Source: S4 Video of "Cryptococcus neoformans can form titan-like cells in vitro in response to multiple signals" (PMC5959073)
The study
The authors grow the encapsulated yeast C. neoformans in a low-nutrient, serum-supplemented medium (TCM) to obtain enlarged cells they call titan-like cells, and study their formation and their behaviour with host cells.

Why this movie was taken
It is part of the macrophage tests. Titan-like cells grown in TCM were added to RAW264.7 mouse macrophage-like cells with the capsule-binding antibody 18B7 as opsonin, and kept at 37°C in 5% CO2 under the microscope. Companion movies use regular-size yeast. Single panel, transmitted light, no fluorescent marker visible in the frames supplied. The caption says an arrow marks a titan-like cell; none is evident in the first or last frame. The printed clock runs from 00.49.31 to 01.29.31, read here as h.min.s since phagocytosis began; 81 frames, so about 30 s apart if evenly spaced. Scale bar 50 µm.

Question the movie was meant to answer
How do macrophages and yeast cells of different sizes interact over time, and which yeast, if any, are taken up?

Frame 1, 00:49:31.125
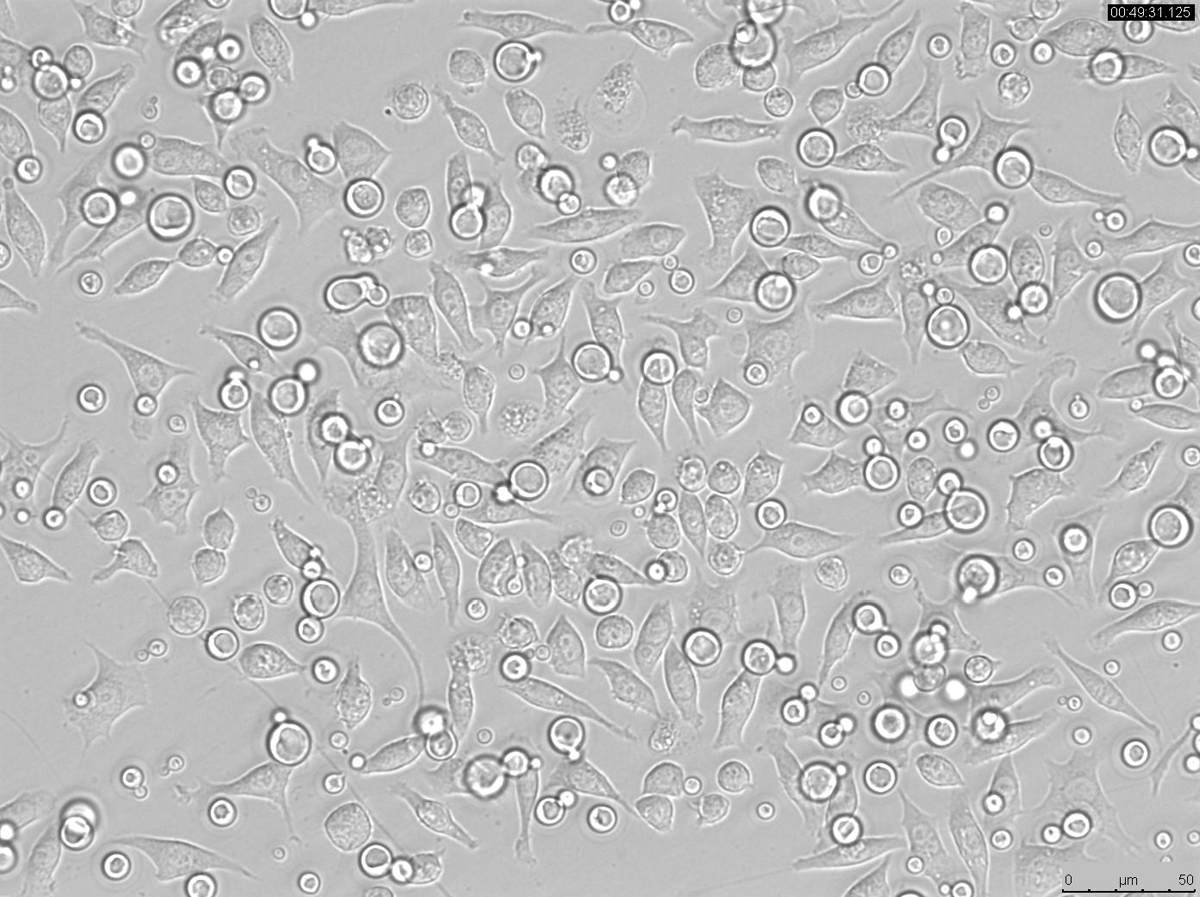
Two cell populations share this dish: RAW264.7 macrophages, spread and spindle-shaped on the substrate, and round *C. neoformans*, whose thick walls refract light as bright rings. Normally the yeast's polysaccharide capsule hides the wall and resists uptake. Here antibody 18B7 binds the capsule, so its Fc tails can engage macrophage Fcγ receptors. In phagocytosis generally, this signalling drives actin to push a membrane cup around the target until it seals. A larger particle demands more membrane and a longer-lasting cup, so the experiment asks whether size alone can defeat an opsonin that should favour eating.

The culture is a mixture, not pure titan-like cells. By the scale bar, yeast bodies run from about 5 µm to roughly 17 µm, as wide as many macrophage bodies or wider; the capsule, invisible here, would make the real target larger still. Several large cells carry small round partners, probably buds or daughters, though some may be neighbours that merely touch.

At 49 minutes contact is already widespread. Many large yeast sit against macrophage edges or tips with much of their outline free, suggesting attachment without engulfment. Some smaller yeast lie within macrophage outlines, but one focal plane cannot separate ingested from overlying cells; the coming movement should help.

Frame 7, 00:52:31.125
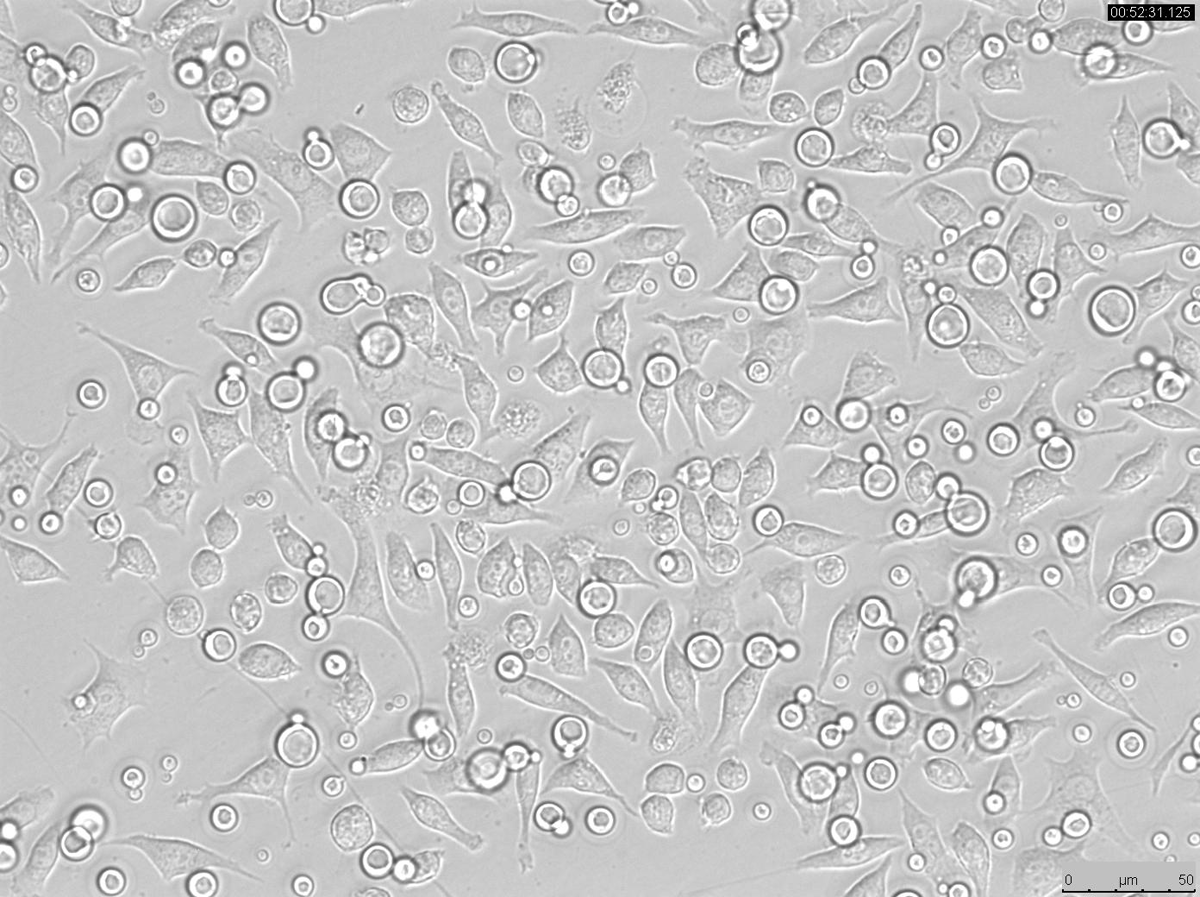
The macrophages keep probing and pulling at the large yeast without visibly engulfing any over these three minutes, but one small yeast now looks taken in. Left of the upper centre, a yeast about 6 µm wide, with a smaller companion that travels with it, lies just outside a spindle-shaped macrophage at 00:51:31. At 00:52:01 it is inside the host's outline with a pale concentric rim around it, and it stays there at 00:52:31. Membrane closing around antibody-coated capsule would look like this, although a yeast sitting on top in a dent of the cell could resemble it.

Most large bodies keep the same macrophage partner and shift only a few micrometres, while several macrophages shorten or reshape their edges, probably through actin remodelling and myosin contraction. That movement could come from traction on the capsule, though gentle flow could also nudge weakly held yeast.

Some small partners now look more like attached buds: in the right half, a medium-sized yeast swings around with its companion still joined. Capsule or antibody bridging could also hold two cells together, so this supports budding without proving it.

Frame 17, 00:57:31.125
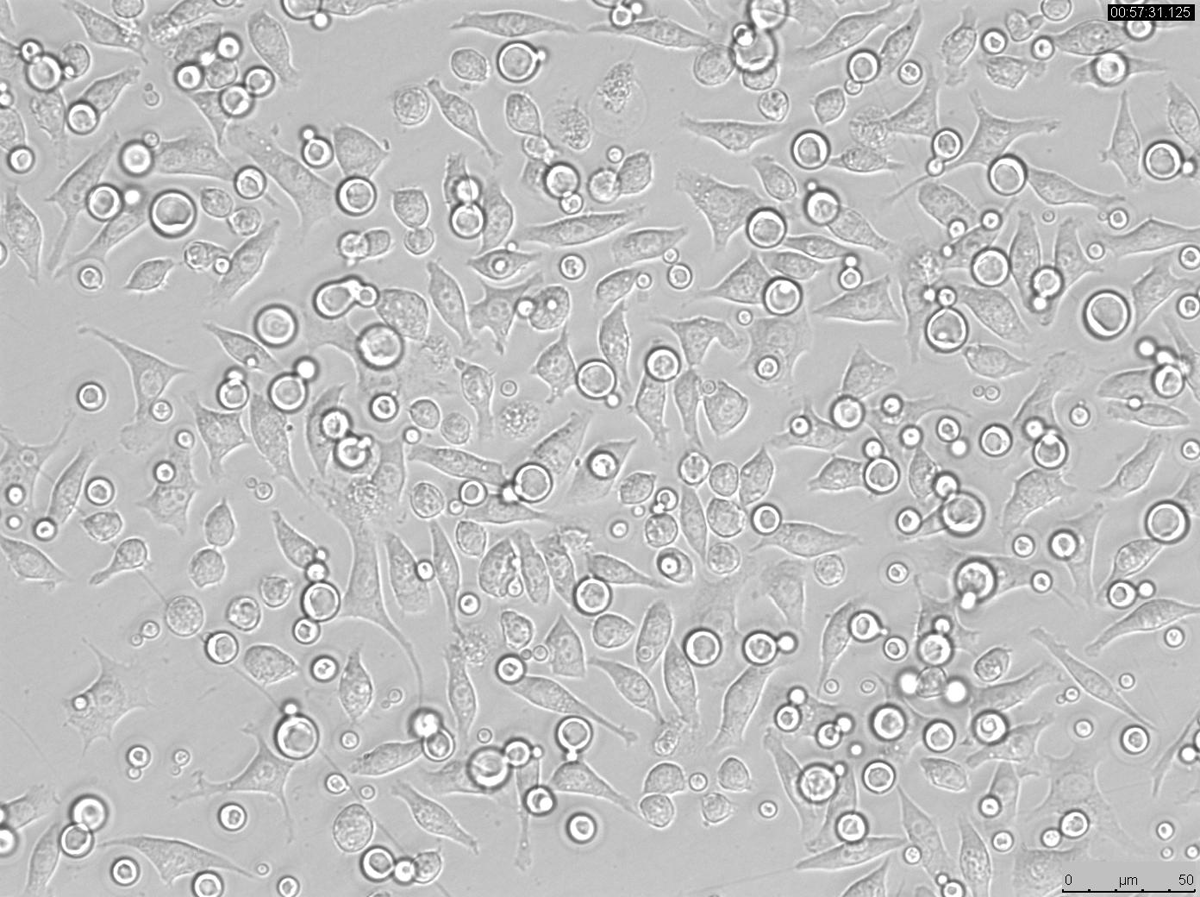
Size-dependent stalling remains the simplest reading: the macrophages hold the large yeast but do not visibly engulf any of them over these five minutes. Most large bodies stay within about 2 to 3 µm of where they were and keep an exposed outline, so no membrane cup appears to be closing. Several small, unattached yeast drift farther, some by 5 µm or more and in differing directions, which favours tethering of the large cells over one shared flow, though greater weight could also steady them.

The hosts are far from inactive. In the right half, a macrophage beside a budded yeast shortens, then re-extends with its tip toward that yeast, probably through cycles of actin protrusion and contraction.

Lower in the culture, a large yeast now shows a distinct small companion at its edge; five minutes is too short to grow one that size, so the pair probably rotated. Small yeast within macrophage outlines still travel with their hosts, without settling whether they are inside.

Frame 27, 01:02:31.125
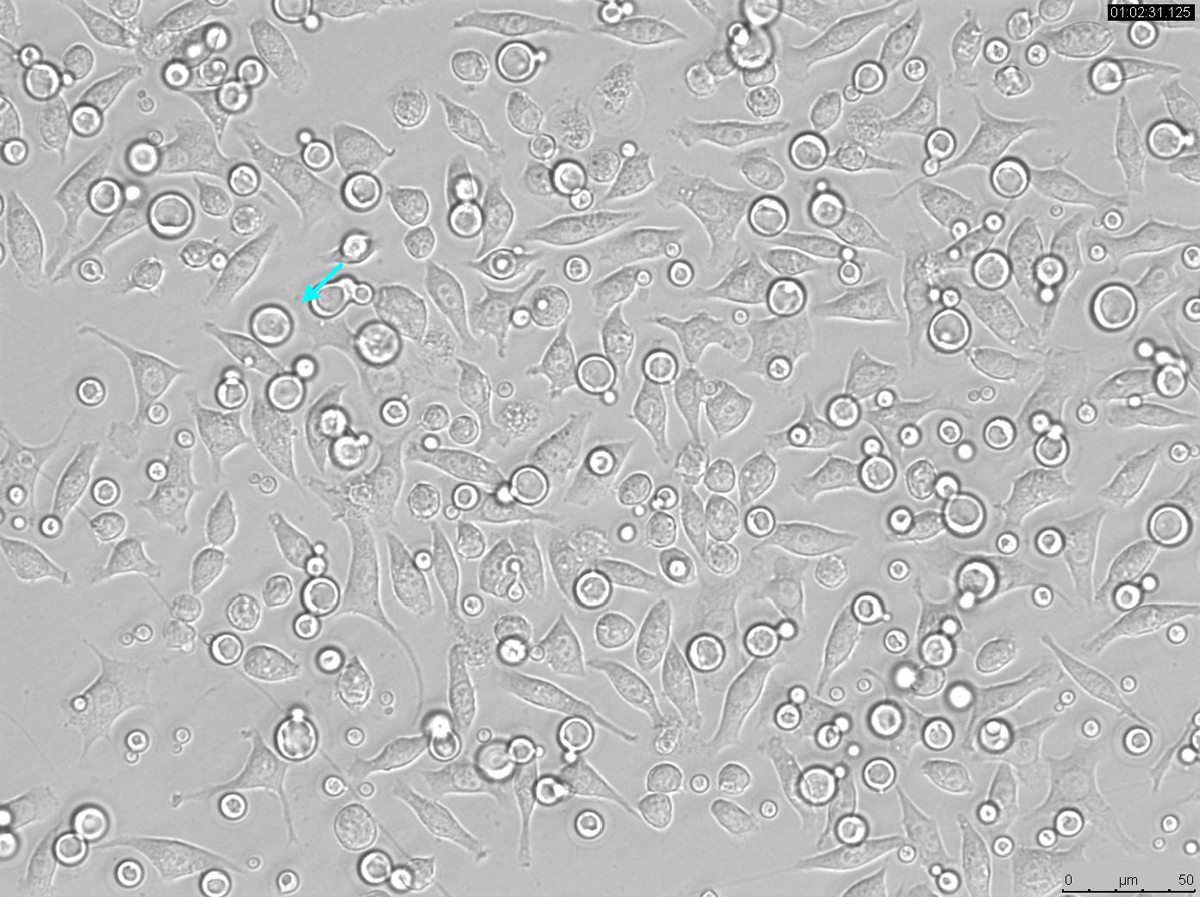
Two macrophages divide among the yeast, so these hosts are cycling as well as probing. At the upper centre, a large rounded macrophage beside a cluster of yeast furrows at about 01:00 and is two bodies by 01:01. In the lower left, a granular sphere elongates at 01:00, pinches at its middle by 01:01 and forms two daughters by 01:01:30, one of them blebbing as cells often do after cytokinesis. A cell in mitosis has rounded up and withdrawn its edges, so it probably spares little membrane for a cup.

The marked titan-like cell still escapes uptake: the arrow, present from 00:59, points to a yeast about 15 µm wide that hardly shifts, keeps its full outline and merely abuts a neighbouring macrophage.

In the lower centre, a yeast of about 10 µm leaves the end of an elongated macrophage and moves some 7 µm up to a rounded one, where their outlines overlap. A retracting protrusion may have pulled it, although release and drift into contact remain possible.

Just above the marked cell, a bright, blebbing rounded macrophage climbs against or over a flatter neighbour. Its outline bends and lobes, which a walled yeast's would not.

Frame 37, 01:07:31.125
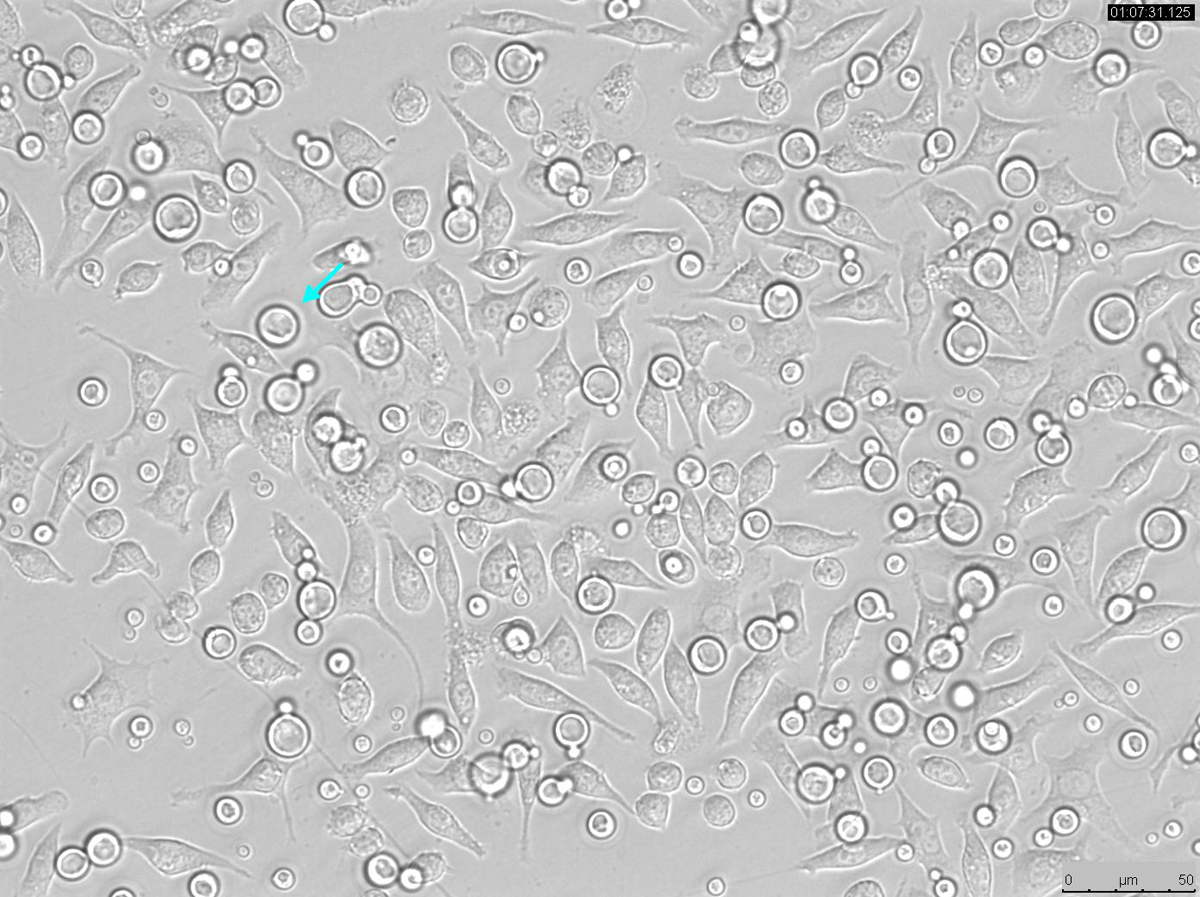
The yeast of about 10 µm in the lower centre moves deeper over its rounded host, but this does not yet show uptake. It shifts about 5 µm until it lies near the middle of the host's outline, and its crisp ring becomes brighter and less sharp on the way. Rising out of the focal plane onto the host's upper surface explains that at least as well as Fcγ-driven engulfment. The marked titan-like cell shifts only about 2 µm and keeps its whole outline exposed.

A third macrophage divides. In the lower left, a large granular sphere elongates at 01:03:30, furrows by 01:04 and is two cells by about 01:06, both with blebbing margins at 01:07:30.

Adhesion can also be mobile. In the right half, a medium-sized yeast lying over an elongated macrophage moves about 15 µm, mostly between 01:04 and 01:05, and stops near the host's tip, while its small companion swings round with it as a bud would. That burst probably reflects a slipping or recoiling attachment rather than steady pulling. Nearby, a spindle-shaped macrophage rounds up, probably by contraction.

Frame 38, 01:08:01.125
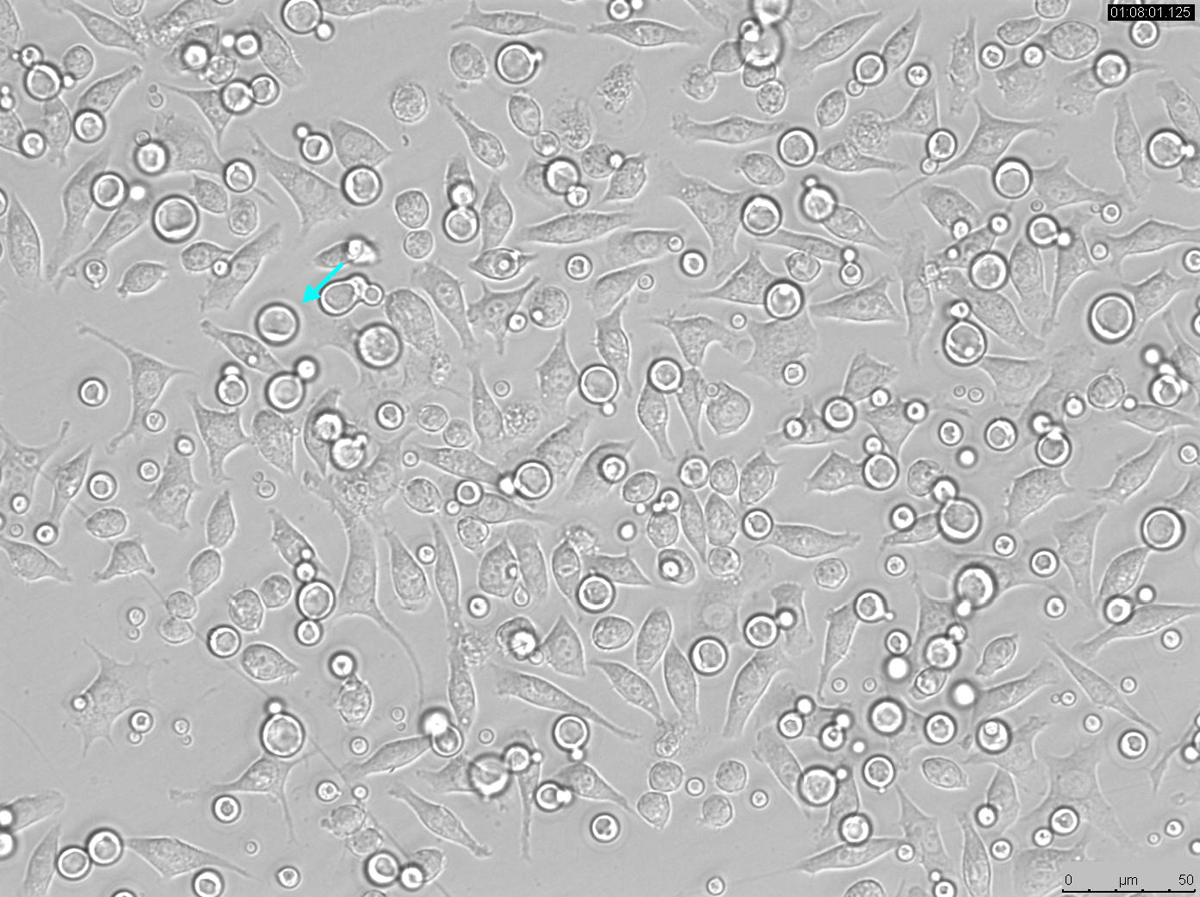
The macrophages gain no visible ground on large yeast in these 30 seconds, and the case for uptake of the roughly 10 µm yeast weakens slightly. That yeast, which I placed near the middle of its rounded host at 01:07, now sits about 2 µm nearer the lower edge of the host's outline. Similar shifts occur in yeast lying clear of macrophages, so this may be ordinary jostling of a cell bound to the upper surface, although movement within a phagosome could look alike. Inward transport is therefore not established.

The marked titan-like cell moves only about a micrometre and keeps its outline exposed. Below it, near the lower left, another large yeast tilts by roughly ten degrees and its small companion swings with it, as expected of an attached bud on a cell free to roll. In the lower centre-left, a granular macrophage subtly reshapes its ragged margin, probably by actin-driven ruffling.

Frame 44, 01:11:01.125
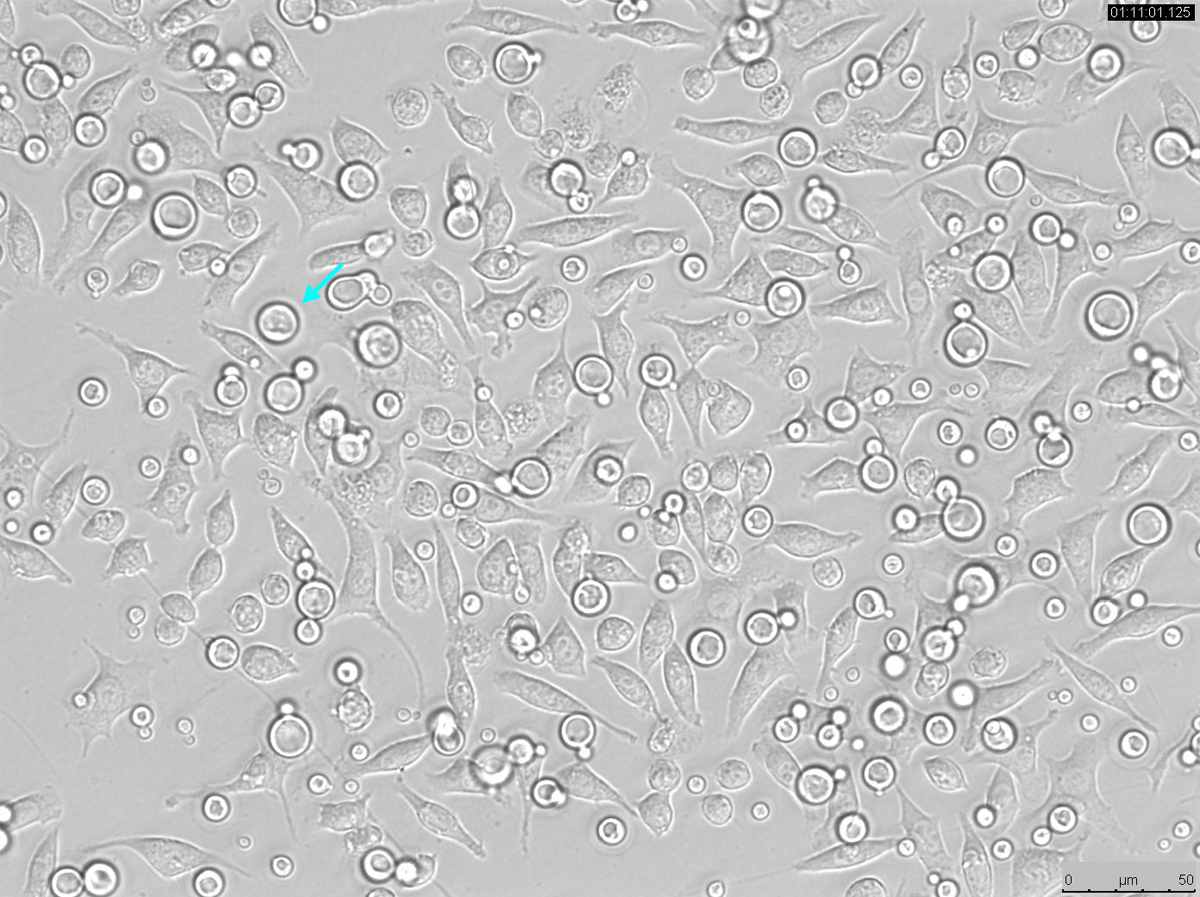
Contact between macrophages and yeast proves reversible, even where a yeast had lain fully within a host's outline. At the centre, a yeast about 9 µm wide that sat over the middle of an oval macrophage slides off across its margin and by 01:10 rests mostly outside, about 5 µm from where it began. Its ring stays bright throughout. That is surface attachment, not ingestion, and it shows that overlap alone is weak evidence.

Near the lower-left edge, a yeast about 13 µm wide and its smaller neighbour move together by roughly 10 µm, mostly in the first 90 seconds, leaving the tip of a macrophage whose thin process now stretches past where they sat. A weak capsule-antibody tether may have slipped, or the extending process pushed them.

At the right, a rounded macrophage spreads within three minutes into a long, flat cell, and lower down a spindle-shaped one rounds up. Unlike the dividing macrophages seen earlier, neither shows a furrow, so rounding alone is poor evidence for division.

A roughly 16 µm yeast shifts about 5 µm alongside a macrophage tip, by traction or drift. The marked titan-like cell barely moves and remains fully outlined.

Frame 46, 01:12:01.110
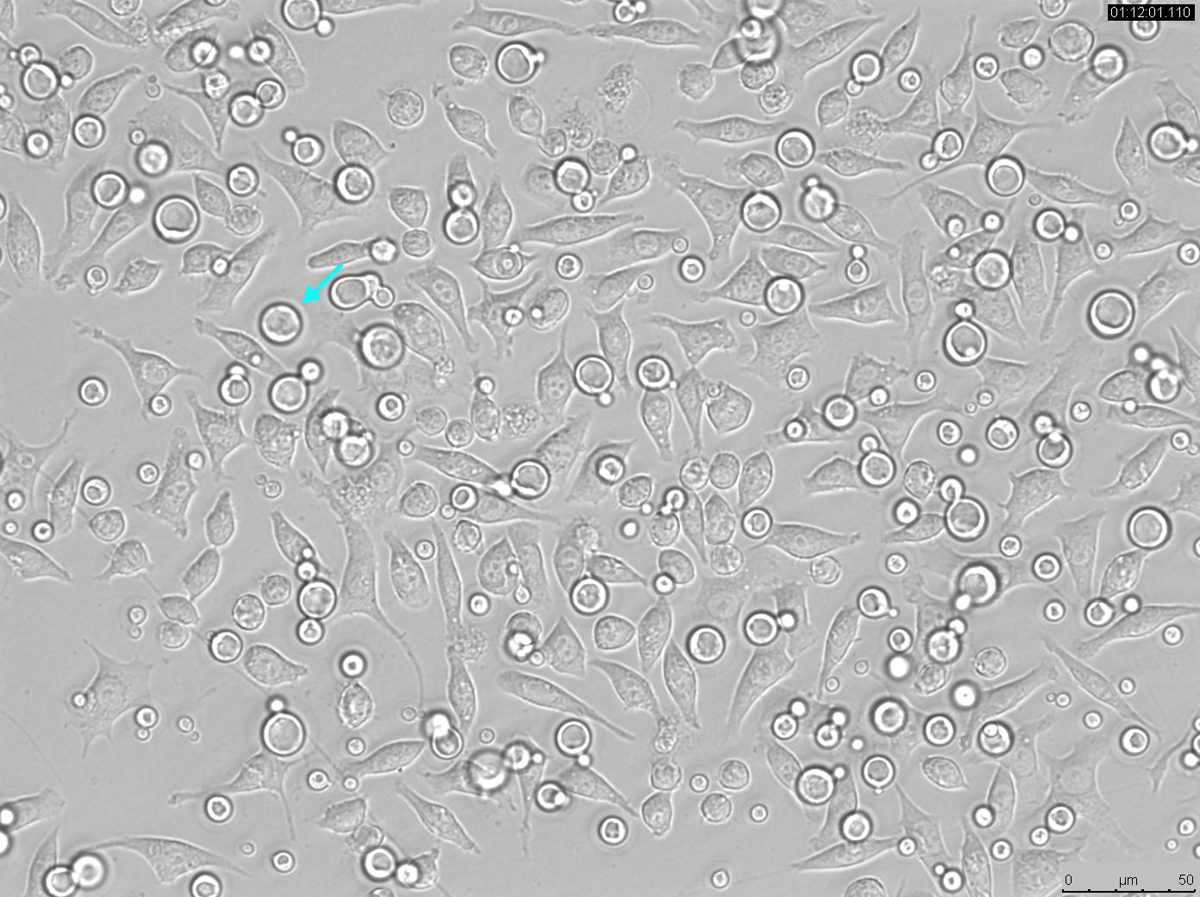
A small budding pair now engages a macrophage, while another macrophage probably enters mitosis. In the right half, the pair had lain flat in a gap between cells; within this minute it swings until the larger member, about 5 µm wide, meets a spread macrophage's margin and appears brighter, as if lifted from the substrate. A short protrusion pulling on antibody-bound capsule could do this, though drift into contact is possible.

In the upper right, a lemon-shaped macrophage becomes a smooth sphere. Loss of both tips with a rounded, unblebbed outline suits mitotic rounding, as in the macrophages that have already divided here, although no furrow is present yet.

The marked titan-like cell moves about 1 µm and stays fully outlined, and neighbouring large cells shift mostly 1 to 2 µm in differing directions, which fits local jostling or weak traction.

In the lower left, the granular macrophage narrows into an oval pointing toward a yeast about 9 µm wide, which moves roughly 3 µm away. The roughly 10 µm yeast in the lower centre still overlaps its rounded host and shows no progress toward uptake.

